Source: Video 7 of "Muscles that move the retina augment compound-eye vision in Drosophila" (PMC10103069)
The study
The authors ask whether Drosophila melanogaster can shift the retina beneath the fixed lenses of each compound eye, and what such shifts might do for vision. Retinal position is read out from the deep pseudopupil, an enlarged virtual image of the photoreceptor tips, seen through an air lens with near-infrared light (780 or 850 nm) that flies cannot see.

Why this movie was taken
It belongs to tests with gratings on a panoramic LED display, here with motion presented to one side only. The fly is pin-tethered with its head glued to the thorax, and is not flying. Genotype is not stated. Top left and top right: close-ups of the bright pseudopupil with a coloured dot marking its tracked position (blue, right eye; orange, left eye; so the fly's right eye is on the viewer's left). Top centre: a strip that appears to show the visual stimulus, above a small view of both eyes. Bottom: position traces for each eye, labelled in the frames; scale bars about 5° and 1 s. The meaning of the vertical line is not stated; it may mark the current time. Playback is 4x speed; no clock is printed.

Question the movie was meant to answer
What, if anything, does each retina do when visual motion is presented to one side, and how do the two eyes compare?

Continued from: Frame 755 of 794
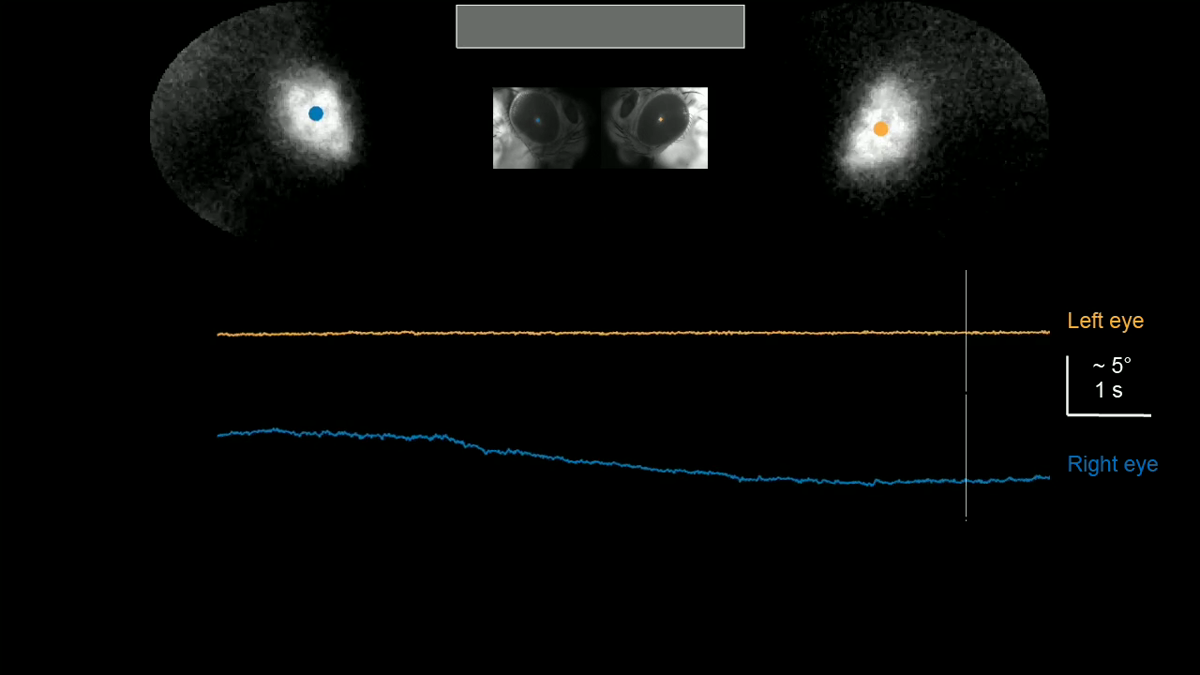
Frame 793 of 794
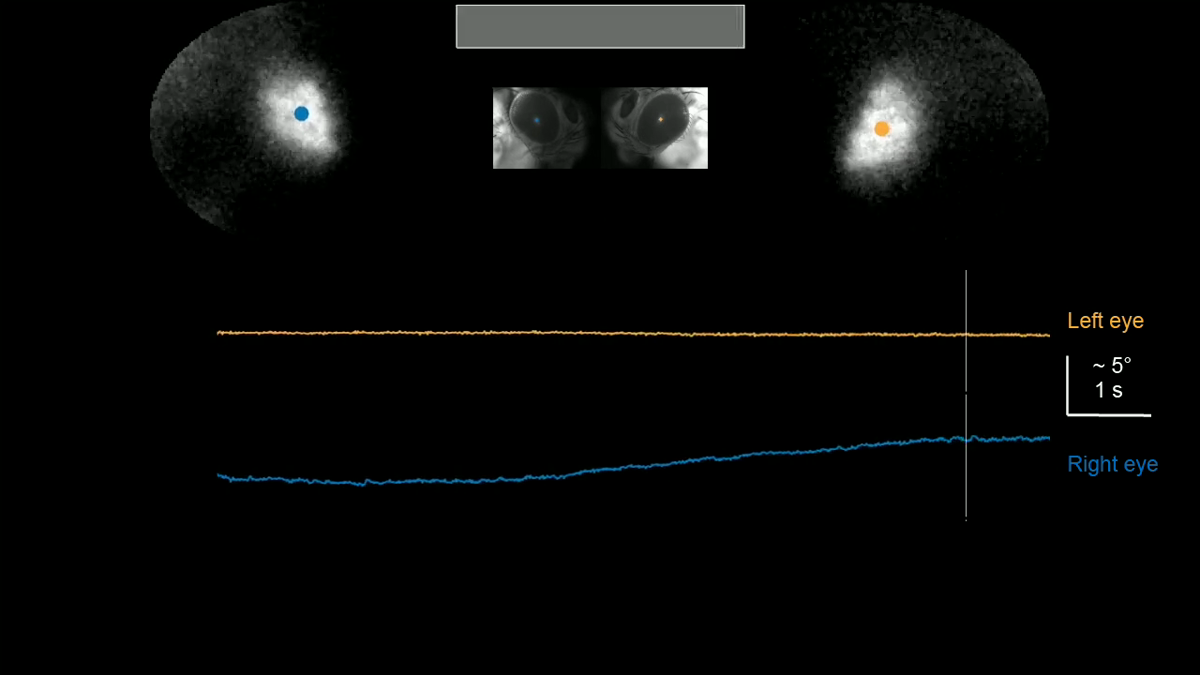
The right retina answers one last stripe presentation by moving outward, so its gaze should swing toward the front, the way the stripes are drifting. After leaking about 0.2–0.3° outward during the grey, its pseudopupil moves another 3.4° in about 5 s. It stops about when the stripes vanish, within 0.3° of where its last inward shift began, and then holds for the remaining second. The brief pause near the inward extreme therefore left the reversal intact.

Speed stays mostly near 0.7–0.8°/s, without the brisk start of the inward shifts. Outward shifts have varied, so my conclusion that both directions start fast and then slow was too general; drive that differs from one presentation to the next could explain this.

The left retina shifts by no more than about 0.2°. Across the movie, each retina turns its gaze with the stripes on its own side, inward tip movement for backward motion and outward for forward motion, in mirror image in the two eyes. This probably reduces image slip through largely separate motor commands. The smoothness suggests continuous motion drive, although no muscle or neuron was recorded.

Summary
Each retina slides beneath fixed lenses, probably pulled by its own pair of small intraocular muscles (known from other work, PMC8944591) under command from motion detectors in the optic lobe. From the repeating trace, fly time is about 6.3 frames per second, or 127 s in all. For roughly the first 58 s, coarse stripes on the left-eye side drift alternately backward and toward the front, about one stripe period per second, for 5 s at a time with 2 s of grey between. The left retina follows each reversal by about 2.6–4.4°: its tips shift inward, so gaze should turn backward, when the stripes drift backward, and outward when they drift forward. The right retina changes by about 0.3° or less in any one presentation, but drifts outward by about 1.4° between frames 33 and 155, through stripes and grey alike. The stripes then move to the right-eye side. The right retina makes mirror-image shifts of about 3–4.5° until the end, while the left creeps about 1.8° toward mid-range over ~20 s, then a few tenths more. Muscle tone or sluggish tissue briefly stores position. The retina averages under 1°/s, and the stripes pass at 7.5°/s or more if the display covers at least half the surround, so following probably removes only a small part of the image slip.

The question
The movie answers clearly for this fly: one-sided stripes move mainly the retina on their own side, in the direction that turns its gaze with the motion. The left moves while the right is nearly still (frames 1, 63, 251), and the roles reverse later (573, 793). Every stripe reversal is matched by a reversal of the driven retina, so direction, not mere stripe onset, sets the response. Stripe direction is read from small steps between frames; the panoramic companion movie shows the same speed with half-sized steps. In that movie, stripes on both sides move both retinas together, the same way across the viewer's screen, so neither eye is incapable. Crossed effects of a few tenths of a degree remain possible. The unstimulated side showed a static fine texture, which might have helped hold that eye still.

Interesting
1. The left retina holds off-centre for ~2 s, leaking by up to about 0.7° toward mid-range, then recentres over ~20 s. Fading muscle tone or tissue elasticity could do this. I am confident of the drift, not its cause. Longer grey periods with and without silenced retinal motor neurons would test it.

2. Shifts vary although stripe speed does not. One left outward shift nearly stopped after 3 s while the stripes kept moving (frames 207–222), one left inward shift (147–178) ended about 1.4° short, and the right pauses briefly near frame 740. Behavioural state or adapting motion signals might change the drive. I am sure of the variability, not its cause. Recording walking on a ball, or motion-sensitive neurons (T4/T5 inputs to the lobula plate control gaze stabilization in other work, PMC10115446), alongside the retina would separate these.

3. Both pseudopupils end roughly 1.5° higher than they began, if the sideways scale also holds vertically. Cuticle landmarks in the small head view stay nearly fixed, so head or tether drift explains little of this. The right eye makes about 1° of its rise in the first seconds of its own stripes, while the left does not, which suggests separate vertical muscle tone in each eye. I am fairly confident that the retinas moved, not why. Repeating this with retinal muscles silenced would decide.

